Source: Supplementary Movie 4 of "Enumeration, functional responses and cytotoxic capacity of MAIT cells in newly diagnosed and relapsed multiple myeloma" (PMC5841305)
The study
The authors study MAIT cells (T cells that recognise vitamin B-related antigens presented by MR1) in multiple myeloma, and use live imaging to ask how human MAIT cells and NK cells behave towards tumour cell lines.

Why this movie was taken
It follows single effector cells with tumour targets, mixed 1:1. The paper cites five movies but lists four files, so the pairing is unsure: either MAIT cells with RPMI-8226 myeloma cells plus 100 nM antigen 5-OP-RU, or NK cells with RPMI-8226 or K562 cells. Brightfield/DIC is grey. Fluo-4 in the effector cells is green, brighter when calcium rises (loading is stated only for MAIT cells). Propidium iodide in the medium (561 nm channel) enters cells with damaged membranes. Single panel, 40x confocal; stated interval 20 s (about 22 s by the clock). Clock in min:s, 00:00 to 104:25. No scale bar; stated pixel size 378.8 nm, if not rescaled.

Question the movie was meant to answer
When effector and target cells meet, does effector calcium change, and what happens to the target cells and when?

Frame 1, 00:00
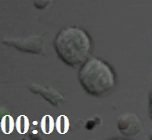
Two kinds of cell share this field: large round tumour targets and smaller effector lymphocytes, either MAIT or NK cells, since the pairing is uncertain. A MAIT cell reads the vitamin B-related antigen 5-OP-RU on MR1 through its T-cell receptor, whereas an NK cell weighs activating against inhibitory receptors. In both, other work shows that recognition releases stored calcium and opens membrane channels. The sustained calcium rise supports release of perforin and granzymes into the contact. Perforin pores or later membrane rupture would let propidium iodide into the target, so Fluo-4 reports the trigger and propidium iodide the loss of membrane integrity.

At the start, the two central cells, probably the targets, touch each other and look healthy, with round, smooth outlines and no propidium iodide. Two slender cells nearby, probably effectors, are polarised like crawling lymphocytes, each with a broad end and a tapering tail; the upper one's broad end faces a target across a narrow gap. Their Fluo-4 is dim, consistent with resting calcium before engagement, though a brighter cell at the field's edge shows that not all are equally quiet or equally loaded. One cell apart from the pair already holds propidium iodide in a compact region, so its membrane failed before filming, from an unknown cause.

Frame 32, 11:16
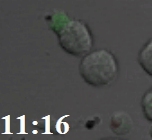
The effector has recognised the upper target, raised its own calcium within seconds of contact, and probably delivered a first cytotoxic hit. The crawler that faced this target touches it by 00:43, when its Fluo-4 is already rising, and by 01:05 it is bright and rounding up. It remains well above its starting level to 11:16, though dimmer at the end. Emptying of internal stores gives only a brief rise, so minutes of signal probably mean calcium entry through ORAI channels opened by STIM1.

The target then brightens in the Fluo-4 channel. Its signal starts to rise at 04:21, fills its whole outline at 04:43 at four to five times its earlier level, halves by the next frame and is nearly back by about 07:00. The effector stays separately visible at the target's pole and the touching tumour cell does not change, so this looks like a calcium transient in the target, which must carry some dye. In other work, such brief influx into targets depends on perforin (PMC8410835) and can occur while propidium iodide stays out (PMC3171411), as it does here. Perforin pores that quickly reseal would fit, but another calcium source in the tumour cell is not excluded.

The effector shifts over the target and at 05:49 stretches a process away, yet stays attached. The target turns pear-shaped, rounds up and elongates again; this reversibility suggests pulling by the effector's actin rather than early death.

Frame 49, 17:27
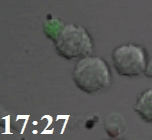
The effector keeps signalling through the same contact, now more than 15 minutes old. Its Fluo-4 stays well above the starting level, and the dimming at 11:16 was not the start of a decline, since the signal is bright again by 12:22. Continued receptor engagement, with calcium entry balancing the pumps that clear it, would explain this plateau. The effector rocks over a small area of the target without letting go, suggesting firm adhesion, probably through LFA-1 binding ICAM-1.

The engaged target looks more granular and its outline more uneven by 17:27, perhaps from early injury or ordinary cortical activity. It still excludes propidium iodide, so sustained calcium has not yet brought detectable membrane failure.

A neighbouring tumour cell moving into view also changes from irregular to rounder with no bright effector visibly attached. Tumour cells can therefore reshape themselves, which weakens my earlier suggestion that the effector's pulling deformed the target.

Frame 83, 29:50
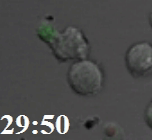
The engaged target is now losing its even shape while the effector continues to signal, about 25 minutes after the brief calcium rise that suggested a hit. Fine projections on its free surface, visible by 21:28, become more prominent by 27:39. A notch is opening beside the effector by 29:06, and by 29:50 the target is angular with a lobe next to that notch, while the tumour cell touching its other side stays round and smooth.

In other work, granzymes activate caspases, which cleave ROCK1 and drive actomyosin contraction and blebbing while the membrane still excludes dye. That would fit here, since no propidium iodide has entered, but effector pulling could also make the notch. A free tumour cell nearby also turns angular at 23:38 and rounds up again, so the test is whether this target recovers.

The effector has stayed docked for about 29 minutes. Its Fluo-4 is somewhat dimmer at 29:50, but the whole image is darker and an earlier dip reversed, so calcium has not clearly fallen.

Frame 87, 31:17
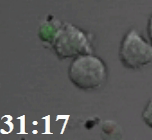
The engaged target has begun to bleb, which makes early killing more likely than simple pulling by the effector. Its lobed outline does not recover. A small bulge appears beside the effector at 30:11, and by 30:33 several more project from its surface, including the side away from the contact. They change from frame to frame and persist at 31:17 around a coarsely granular body. Such a spread suggests the whole cortex is failing: membrane probably detaches from contracting actomyosin and cytoplasmic pressure pushes it outward, as the caspase–ROCK1 route would predict. A stress response to membrane injury could look similar, and caspase activity is not measured.

The target still shows no propidium iodide, so blebbing comes before detectable loss of membrane integrity. The effector stays attached, compact and bright with Fluo-4, so calcium signalling has outlasted the onset of damage. Nearby tumour cells turn angular but do not bleb this way, setting the engaged target apart from ordinary shape changes.

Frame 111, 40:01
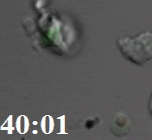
The engaged target is now breaking down in an apoptosis-like way. By 32:44 its main body has shrunk markedly, and by 35:39 it is a small granular remnant among rounded, pale lobes, some of which look separate. A larger clear bleb stands beside the effector at 37:06. Loss of volume with budding fits caspase-driven contraction, probably with potassium and water leaving the cell, whereas lytic death would usually swell it. The remnant still shows no propidium iodide, although the long-dead cell nearby remains positive, so the target has collapsed before any detectable dye entry.

The effector stays bound to the remnant, and its Fluo-4 is still well above the starting level at 38:34. Target collapse has therefore not promptly ended signalling or triggered release. By 40:01 the cells overlap, and their refraction makes calcium unreadable.

The neighbouring tumour cell moves around and partly over the remnant, yet stays largely smooth and dye-free through 38:34. Damage is thus still confined to the cell the effector engaged, consistent with directed killing.

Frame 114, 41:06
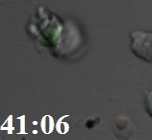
The effector is still signalling about 39 minutes after docking, even though the cell it engaged has already collapsed. Its Fluo-4 can be read again at 40:23 and 40:45, when it shines as a compact, bright body among the overlapping cells. The patchier signal at 41:06, crossed by a dark refractile edge, is not good evidence of a calcium fall. Receptor ligands on the remnant probably keep calcium channels open, although contact with the neighbouring tumour cell could now contribute.

Bright lobes on the far side of the cluster swing from extended to folded against the effector within a minute, so they are probably tethered blebs or a motile process rather than free fragments. A smooth, pale, rounded body also becomes more exposed on the opposite side. It could be the neighbour rounding up or a large fluid-filled bleb; its owner cannot be settled here. Neither it nor the remnant shows clear propidium iodide, so a second killing or late lysis is not yet supported.

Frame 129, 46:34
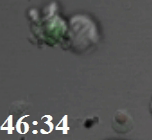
The dying target is still in pieces around the effector, while the neighbouring tumour cell has come through intact. As the cluster opens out between 44:45 and 45:50, the pale body left unassigned at 41:06 proves to be a whole, rounded cell with its own continuous edge, almost certainly that neighbour rather than a fluid-filled bleb. It neither blebs nor takes up propidium iodide, so close proximity to the killing has not visibly harmed it.

The target's remnant is now a granular body fringed by many small round lobes. They keep rearranging but stay with the cluster, as tethered blebs or adherent apoptotic bodies would. It still shows no clear propidium iodide, about 14 minutes after its collapse began.

The effector's Fluo-4 fluctuates but remains elevated. At 45:50 the remnant lies between it and the neighbour, so neighbour contact now looks less likely to be sustaining the signal. Ligands on the remnant probably still engage its receptors, delaying detachment.

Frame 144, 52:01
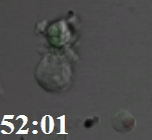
The effector appears to be probing the surviving tumour cell without fully leaving its first victim. Its Fluo-4 is bright and compact at 47:17. By 49:28 the signal is dimmer and drawn into a narrow zone between a rounded, granular body, probably the target's remnant, and the neighbour. This could be the first real calcium drop, as fewer receptors stay engaged and pumps clear the ion, and lower calcium generally lets lymphocytes crawl again. A thinned or overlapped cell would also look dimmer, however, and by 52:01 the signal is compact and somewhat brighter, so signalling has not ended.

The neighbour bulges toward the cluster at 50:56 and is round again by 52:01, as if briefly tethered and pulled. It neither blebs nor takes up propidium iodide, so a second kill is not yet supported. My earlier view that the remnant separates effector from neighbour held only briefly. Pale lobes still cling around the remnant, which remains free of clear propidium iodide.

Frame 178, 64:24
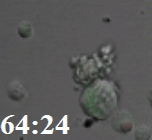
The effector has turned to the neighbouring tumour cell and has probably hit it too: calcium appears to jump throughout that cell at 61:51. The effector's Fluo-4 is bright where it is wedged between remnant and neighbour at 54:12 and 56:01, weaker along the remnant at 58:12, dim at their junction at 60:23 and bright there again at 61:29. One frame later, about 22 s, the neighbour's whole outline carries about five times its earlier signal, while a patch of effector signal can still be picked out at the junction.

So even and fast a rise is hard to explain by a lymphocyte spreading over the cell. It repeats the first target's transient at 04:43, and perforin pores would explain both, although another calcium source is possible. The rise fades from most of the cell over about two minutes, but from 63:40 to 64:24 signal persists over one half, with no separate effector outline. This patch is probably the effector flattened over or under the neighbour, or calcium still raised in part of it. The neighbour, lobed at 56:01 and 58:12, is round again but more granular, without clear blebbing or propidium iodide, so its death is not shown.

The remnant's core gains a faint propidium iodide tint from about 57 to 59 minutes, tentatively secondary necrosis some 25 minutes after collapse began: apoptotic bodies left uncleared eventually become leaky.

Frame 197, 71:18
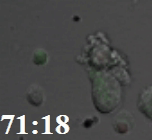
The first victim's membrane now appears to be failing, as its remnant holds a weak propidium iodide signal in one compact core from 67:40 to 71:18. The dye fluoresces on binding nucleic acid, so it is probably reaching residual chromatin, which strengthens the case for secondary necrosis. The core is still fainter than the long-dead cell, suggesting slow or partial leakage.

The neighbouring tumour cell lengthens from round to oval, narrowing toward the remnant, as if tethered there. The Fluo-4 patch gathers near the remnant by 65:29, then stretches along one flank, which fits an effector spread over this cell. Because the neighbour itself seemed to brighten at 61:51, calcium still raised in part of the tumour cell remains possible. The pale lobe beside the neighbour has no clear owner. Nearly ten minutes after its calcium rise, the neighbour still excludes propidium iodide and does not bleb.

Apart from the cluster, a Fluo-4-dim cell, probably an unengaged lymphocyte, repeatedly extends and retracts processes. A small round cell brightens modestly without visible target contact, so calcium can rise without a visible conjugate, unless focus changed.

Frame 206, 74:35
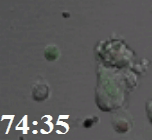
The first victim's remnant is contracting into a tighter mass while its core holds a weak propidium iodide signal that does not clearly grow. Slow leakage from secondary necrosis still fits better than sudden rupture. Its projecting lobes are drawn in or folded against the body by 74:35, while one group swings outward but stays attached, perhaps moved by the neighbour or by a hidden effector.

The neighbouring tumour cell stays oval, unblebbed and free of propidium iodide, so some 13 minutes after its calcium rise there is no sign of breakdown. The first target also kept its integrity for about 25 minutes after its own rise, so a delayed death is not ruled out. The Fluo-4 patch shifts from one flank toward the middle, but with no separate effector outline, an overlying lymphocyte and raised calcium inside the tumour cell remain equally hard to exclude.

The small round cell away from the cluster brightens at 72:24 and 73:29, with dimmer signal between and afterwards. These may be calcium oscillations without target contact, although focus or illumination could contribute. The Fluo-4-dim cell briefly becomes two-lobed at 73:29, then rounds up, so its cortex remains active without a detectable calcium rise.

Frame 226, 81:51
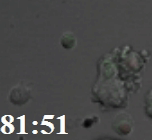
The lymphocyte hidden on the neighbouring tumour cell is probably gathering itself back into a compact body. The Fluo-4 patch, spread along the flank until 77:08, withdraws to the end beside the remnant by 78:13, and by 81:51 is an oval with its own outline, leaving the rest of the tumour cell nearly free of signal. A whole-cell calcium rise like the neighbour's at 61:51 would not be expected to withdraw this way, so an overlying effector is now favoured for the patch, although dye in a tumour-cell compartment is possible. The signal is modest, so its calcium level remains uncertain.

The neighbour changes late: smooth through 78:13, it becomes coarsely granular with a ragged far edge at 80:46 and 81:51. This could be early cytotoxic injury or active ruffling; it still excludes propidium iodide.

The first victim's core keeps its weak propidium iodide signal, somewhat better exposed as the remnant swings alongside the neighbour. The Fluo-4-dim cell elongates, extends projections and moves farther away, then rounds up: motility without detectable calcium activation.

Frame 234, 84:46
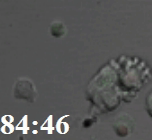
The neighbouring tumour cell now looks more actively motile than dying. The ragged far edge at 81:51 resolves into a few thin processes reaching the small dark particle by 84:46, while the rest of its outline becomes smoother and the waist near the remnant fills in. These are probably actin-based protrusions or retraction fibres anchored to the substrate, which weakens the case for early cytotoxic injury. The cell still excludes propidium iodide and does not bleb progressively.

The compact effector outline inferred at 81:51 did not last. The Fluo-4 signal becomes faint and diffuse by 82:57 to 83:41, then forms a broad patch over the half nearer the remnant by 84:24. A lymphocyte re-spreading over the tumour cell would fit, but dye within the tumour cell is again hard to exclude, and no strong calcium rise accompanies the change.

The first victim's core keeps weak propidium iodide without clear growth, so leakage has not accelerated. The separate Fluo-4-dim cell extends processes, elongates, then becomes angular, still without detectable calcium activation.

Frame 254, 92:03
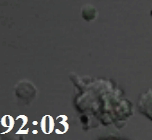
The neighbouring tumour cell may now be entering the same kind of breakdown as the first victim. Its far edge first spreads into two blunt protrusions with a hollow between them by 88:24. By 90:57 the cell has drawn into a compact, coarsely granular mass with a pale, club-ended process, and by 92:03 its surface is knobbly around a thinner finger. This weakens my view at 84:46 that it was simply motile. Caspase-driven cortical contraction would fit, but vigorous actin protrusion remains possible, and the process could belong to the hidden effector. The cell shows no clear propidium iodide, so its death is unproven.

Fluo-4 signal fades from the neighbour's body and gathers in patches over the remnant from 88:24, perhaps as the effector moves back there. The remnant's propidium iodide stays weak, becoming patchier by 92:03 as lobes overlap it, so leakage has not clearly increased.

The separate Fluo-4-dim cell keeps extending short processes in changing directions without travelling far or detectably raising calcium.

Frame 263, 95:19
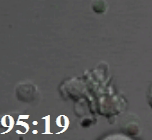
The neighbouring tumour cell is probably breaking up as the first victim did, about an hour after that collapse and some 32 minutes after its own calcium rise. Its finger becomes club-ended at 92:25, and a pale lobe swells on another side by 93:52 and is gone by 94:14. By 95:19 the mass has split into a compact, finely granular body and a knobbly column with a new terminal lobe, while a clear bleb bulges beneath the body. Such fast turnover over several sides suggests pressure-driven blebbing, with cortex detaching and re-forming, more than crawling. The compact body could instead be the hidden effector uncovered, and without propidium iodide in either part, death remains unproven.

The first victim's propidium iodide core is better exposed, a compact patch within a rounded remnant, so an increase in leakage is uncertain. Fluo-4 is only speckled over the column and remnant, so no effector calcium rise can be assigned. The propidium iodide-positive body that comes closer to the remnant is almost certainly the long-dead cell present from the start, displaced as a large cell passes beside it. Its death is unrelated to this encounter.

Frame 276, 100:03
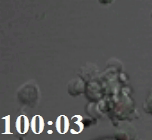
The neighbouring tumour cell is now breaking down in the apoptosis-like way of the first victim, so a second death has become the likelier reading. The two parts seen at 95:19 had not separated for good: by 96:47 they draw together into one compact, coarsely granular mass. Smooth round lobes then emerge from 97:30, and by 100:03 several ring the mass, one projecting well away from it. Contraction followed by blebbing on several sides fits actomyosin squeezing cytoplasm out where the cortex has detached, probably under caspase control. No distinct effector emerged from the compact body, which weakens that alternative.

The lobes show no clear propidium iodide, so this cell too is fragmenting before detectable leakage. The first victim's core stays weakly positive without sustained brightening. Fluo-4 remains patchy over the mass and remnant, so no effector calcium rise accompanies the collapse itself. The neighbour's own calcium rise at 61:51, beside a signalling effector, did precede this breakdown by about half an hour, much as in the first target. Delayed killing by the effector is therefore the likelier cause, although it remains an inference.

The separate Fluo-4-dim cell changes from round to tapered, still without a detectable calcium rise.

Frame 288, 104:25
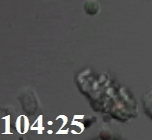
The neighbouring tumour cell passes from active blebbing to shrinkage, strengthening the case for a second apoptosis-like death. Its large smooth lobes are still extended at 100:47; one narrows into a finger by 102:14, and by 104:25 almost all are gone, leaving a compact, coarsely granular mass joined to the first remnant. Actomyosin re-forming beneath bleb membrane probably pulled most lobes back, which needs ATP, although some may have folded in or been shed. The cell still shows no clear propidium iodide.

The first victim's propidium iodide core looks brighter from 102:58, perhaps from further leakage, but bright refractile lobes now overlap it. A round cell with modest Fluo-4 drifts in without touching the cluster.

Overall, the effector's calcium rose on docking at 00:43 and stayed high through the first collapse. Each tumour cell showed a rapid whole-cell calcium rise beside the effector, at 04:43 and 61:51, and blebbed about 25 and 32 minutes later. Dye entered the first victim nearly half an hour after blebbing and has not clearly entered the second. This repeated order favours two hits by one lymphocyte, although its identity through the overlap is not certain and perforin is not measured.

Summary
A cytotoxic lymphocyte, either MAIT or NK, recognises a tumour cell through surface receptors. In other work, the resulting calcium rise supports release of perforin and granzymes. Here, a polarised effector is dim for Fluo-4 at 00:00, touches its target and begins to brighten by 00:43, and stays elevated, with fluctuations, until about 47:17. At 04:43 the target itself brightens briefly throughout, probably calcium entering through short-lived perforin pores. It then keeps its integrity for about 25 minutes, with fine projections from about 21:28, blebs from 30:11, shrinks from 32:44 and is a lobed remnant by 35:39. It excludes propidium iodide throughout this collapse, as in apoptosis. A faint tint appears at about 57 to 59 minutes and a weak but consistent core by 67:40, probably secondary necrosis.

The effector moves between the remnant and the neighbouring tumour cell. At 61:51 that neighbour shows the same sudden whole-cell Fluo-4 rise, while the effector later loses its clear outline. The neighbour contracts and begins to bleb between 90:57 and 93:52, blebs strongly to 100:47, and by 104:25 is a compact mass without clear propidium iodide.

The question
The movie answers much of it. For the first encounter the order is clear: effector calcium rises on contact (00:43), target calcium rises four minutes later (04:43), the target blebs about 25 minutes after that (30:11) and collapses by about 35 minutes, and propidium iodide is detectable only near 58 minutes. The untouched look of the neighbour at 31:17 favours directed killing. The neighbour repeats the sequence after its own calcium rise at 61:51, with the effector bright at the junction at 61:29, so a second kill by the same lymphocyte is likely but not proven. These are two tumour cells in one cluster, and neither granule release nor caspase activity is measured. The movie cannot say whether the effector is MAIT or NK, or whether antigen was needed.

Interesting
First, each tumour cell that died showed a rapid whole-cell Fluo-4 rise about half an hour or less before blebbing (04:43 and 61:51), while the touching neighbour stayed dim during the first. Similar influx marks perforin pores in other work (PMC8410835) and can occur without propidium iodide entry (PMC3171411). I am fairly sure of the rises, less of perforin as their cause. Targets carrying their own calcium reporter, facing perforin-deficient effectors, would test it.

Second, the first target lost its shape nearly half an hour before detectable propidium iodide, and the neighbour never clearly became positive. Dye-based counts could therefore miss early deaths. I am confident of the order, less of the apoptotic mechanism. A caspase-3 reporter and annexin V alongside propidium iodide would test it.

Third, the effector kept signalling and stayed with its victim for more than ten minutes after collapse, and the second calcium rise came nearly an hour after the first. Ligands on the remnant may hold it, slowing serial killing. I am fairly sure of the persistence, not the cause. Blocking MR1, or NK receptor ligands, after collapse would test it. Z-stacks with an effector membrane label would confirm that the same cell made both hits.

